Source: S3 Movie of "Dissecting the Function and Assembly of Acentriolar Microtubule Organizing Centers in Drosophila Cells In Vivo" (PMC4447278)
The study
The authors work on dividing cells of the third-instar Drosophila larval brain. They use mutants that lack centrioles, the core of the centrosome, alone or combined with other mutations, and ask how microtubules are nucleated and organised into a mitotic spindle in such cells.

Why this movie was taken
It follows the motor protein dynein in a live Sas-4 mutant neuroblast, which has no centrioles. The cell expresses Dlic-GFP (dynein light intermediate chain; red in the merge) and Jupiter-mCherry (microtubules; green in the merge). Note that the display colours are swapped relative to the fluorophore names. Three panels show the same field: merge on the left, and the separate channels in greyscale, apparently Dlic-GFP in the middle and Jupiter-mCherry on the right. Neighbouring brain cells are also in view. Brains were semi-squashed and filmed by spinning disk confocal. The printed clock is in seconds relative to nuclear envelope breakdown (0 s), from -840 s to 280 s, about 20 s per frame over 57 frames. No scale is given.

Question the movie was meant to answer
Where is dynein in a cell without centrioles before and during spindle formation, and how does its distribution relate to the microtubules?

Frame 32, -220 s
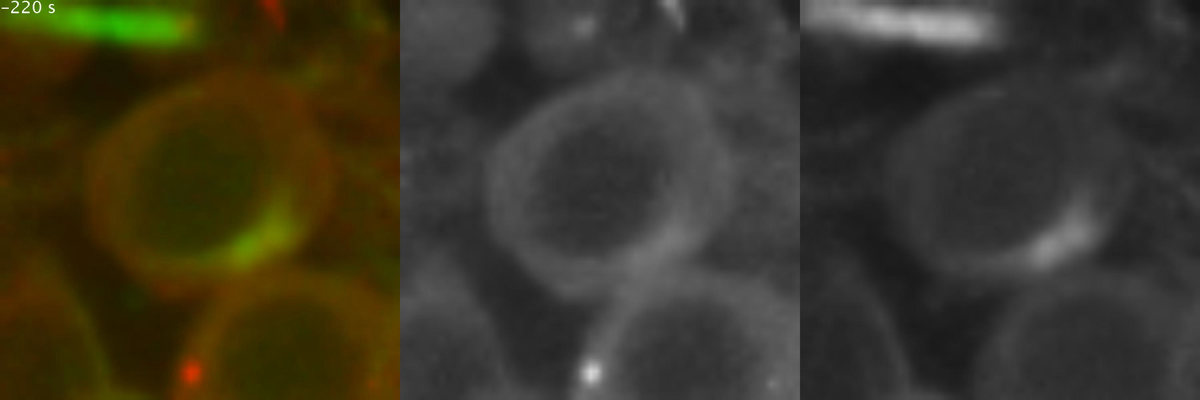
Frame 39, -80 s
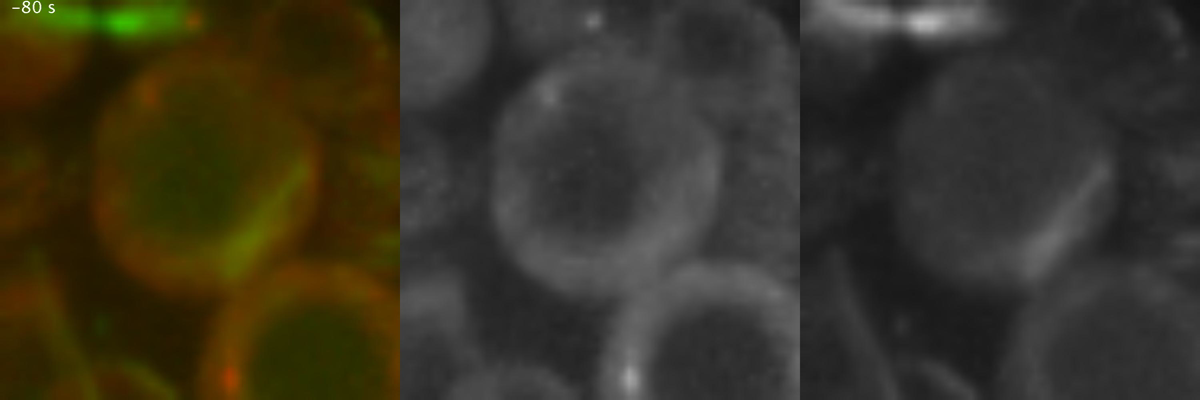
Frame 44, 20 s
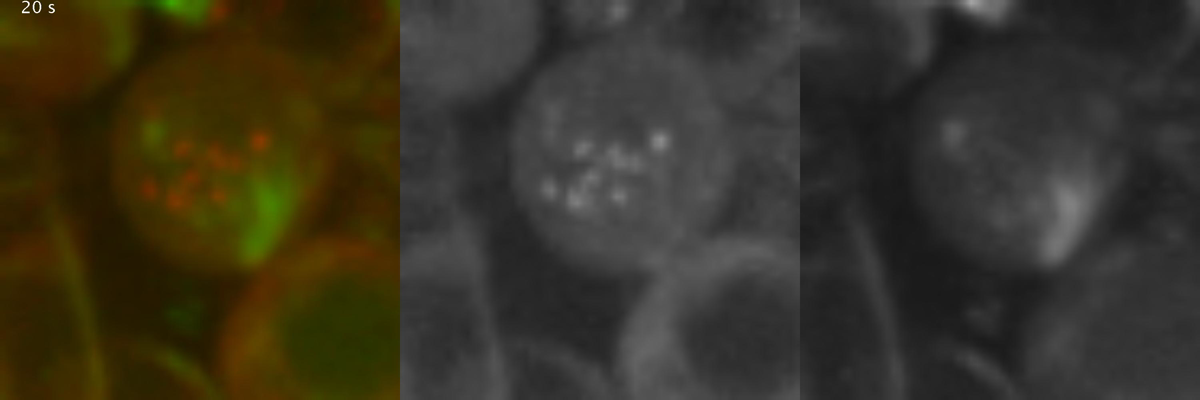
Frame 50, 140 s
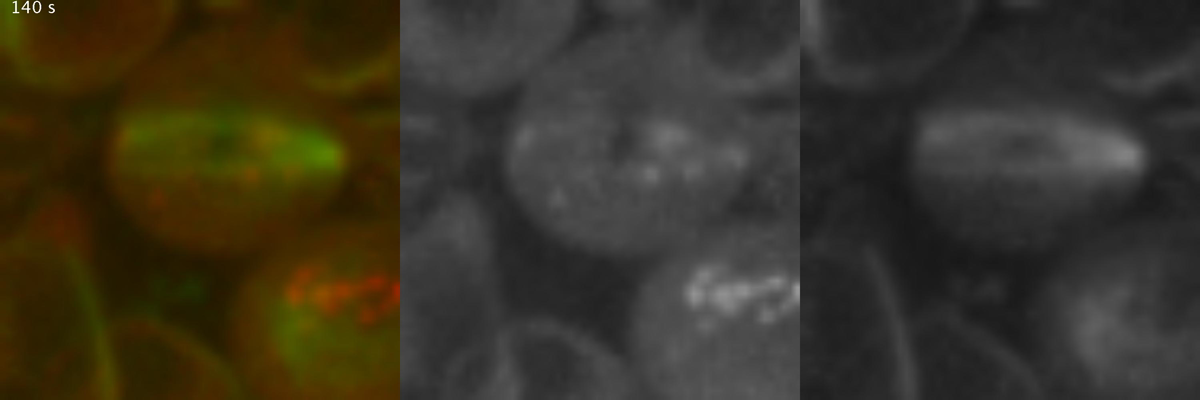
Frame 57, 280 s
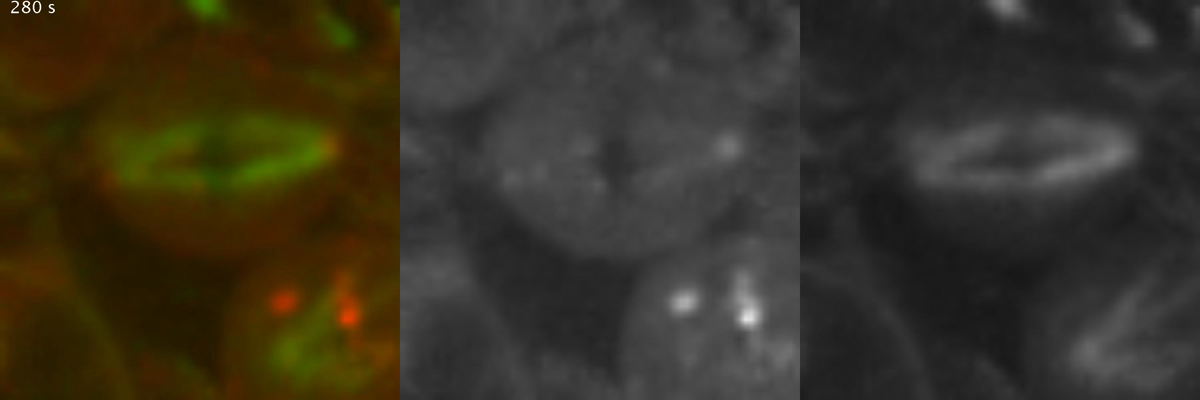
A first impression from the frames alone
The second pole looks focused, opens into a rounded arch, then converges again. Seen: at 120 s the weaker end carries a compact Jupiter spot. At 140 s it is blunt, and at 180-200 s the outer microtubules curve round it as a nearly closed arch with no bright apex. By 240-280 s the bundles converge again. The opposite pole stays tapered from 140 s. The end therefore seems to cycle, so calling it simply 'blunt' may miss repeated loss and recovery of focus. Inference: a small organising centre may not hold newly added chromatin-derived bundles until minus-end motors re-cluster them. A faint Dlic-GFP spot lies at the arch tip at 200 s, shortly before reconvergence, so dynein may arrive where refocusing follows.

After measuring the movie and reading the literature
One acentriolar spindle end widens, then partly narrows
In one fly brain cell dividing without centrioles, the weaker end of the spindle goes once from a spot to a wide arch and then to a narrower, forked end; whether it truly opened or was viewed in a different slice cannot be decided, and repeated dynein-driven refocusing is not shown.

The test that would decide this, a Z-stack, cannot be run: the Methods give no Z information for live imaging. One cell was counted.

Fly neuroblasts lacking Sas-4 build spindles without centrioles, so each pole must be gathered by motors, helped in some cells by small acentriolar organising centres. The reader proposed that the weaker end loses and regains focus repeatedly, with dynein arriving before recovery.

The shapes are there. The left end goes from a compact Jupiter spot at 120 s, through a blunt end at 140 s, to a smooth arch at 180-200 s, then narrows. Its width rises from 33 to 74 px and falls to 34 px, while the right end stays at 35-43 px from 140 s.

The stronger claims fail. There is one opening and one partial closing, not a cycle. The narrow frames at 220-240 s reflect one bundle outshining the rest; at 260 s the width is 65 px with two bundles, and the tip signal stays about half its earlier value. Dynein timing does not fit either: a left-end spot is detected in 4 of 4 opening or arch frames, 0 of 2 narrow frames, and again at 260-280 s on a forked end. Dynein as cause is untested.

Is the opening real? Evidence is mixed. For viewing geometry, left-end spread follows apparent spindle length, midzone spread and cell-section area over eight frames, and the arch vanishes as the spindle shortens by 16 px, turns by about 6 degrees and the field shifts. Against it, section area changes only about 7%, the half-maximum left/midzone ratio is not constant (0.35-0.76), and in S2 a strongly turning spindle's left-end spread did not follow its midzone. I lean to geometry acting on a genuinely poorly focused end, at about 50%, with real one-sided opening at about 40%.

The size is not exceptional: left-end spread varies 1.76-fold here, 1.75-fold in S1 and 1.55-fold in S2. S2, which lacks aMTOCs, has a partly similar forked-then-sharper end; S1 only narrows.

The paper uses this movie to show dynein at acentriolar poles. Fig 7E marks both ends of what looks like this cell and omits the arch; Figs 2, 5 and 9 do not address it. The nearest opened paper, PMC8963883, describes dynamic pole splaying after dynein loss and cites human oocyte poles that split and rejoin. What would remain new is one unproven example in a mitotic fly cell.

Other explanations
1. Real one-sided opening of a weak pole as bundles join, with partial re-bundling (about 40%). For: only one end widens; tip Jupiter signal falls by half and stays low; S2 shows end width is not a simple read-out of midzone or tilt. Against: width tracks length and section area; plane and axis shift at closure.
2. Reader's repeated cycle with dynein arriving before refocusing (about 4%). For: bright Dlic spot at 200 s, before narrowing. Against: one opening only; spot present in 4 of 4 opening/arch frames (140-200 s), 0 of 2 narrow frames (220-240 s), and again at 260-280 s on a forked end. Causation untested.
3. Always tightly focused pole moving out of plane (about 6%). For: signs of tilt. Against: closed arch with no apex; bundles still separate at 260-280 s.

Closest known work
Nearest: PMC8963883 (opened, passages): C. elegans oocytes; dynein removal makes acentrosomal poles splay dynamically, and it cites Holubcova et al. 2015 for human oocyte poles that split and come back together. Same kind: unstable acentrosomal pole. Different: meiosis; splaying there follows dynein loss. 
PMC4447278 (opened, source): same movie, Ncd/dynein/aMTOC model for pole focusing; no transient opening described.
PMC4042853 (opened, passages): asl Drosophila spermatocyte spindles, poorly organised; no pole cycle in passages read.
PMC1971134 (opened, passages): DSas-4 germline spindle orientation.
PMC9757581 (abstract only): ZYG-9 loss splits acentrosomal poles.
What would be left as new: one Sas-4 neuroblast in which one end appears to open once, unproven in 3D.

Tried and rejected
Discarded: a check pole widths (end detection gave 82-110 px for a spindle of about 240 px; its fitted axis angle was kept); a check mask widths (masks broke when the spindle was hollow); a check cell area (merged with neighbours), replaced by radial outlines in a check, which are unstable at 100-120 s. A check widths mix tilt with shape. My earlier claim that left width simply scales with midzone was withdrawn: true for spread, not for half-maximum, and not in S2. My earlier label 'artefact' was also withdrawn, since a change of optical section is not shown to explain all of it. Fig 7E was compared by eye only.

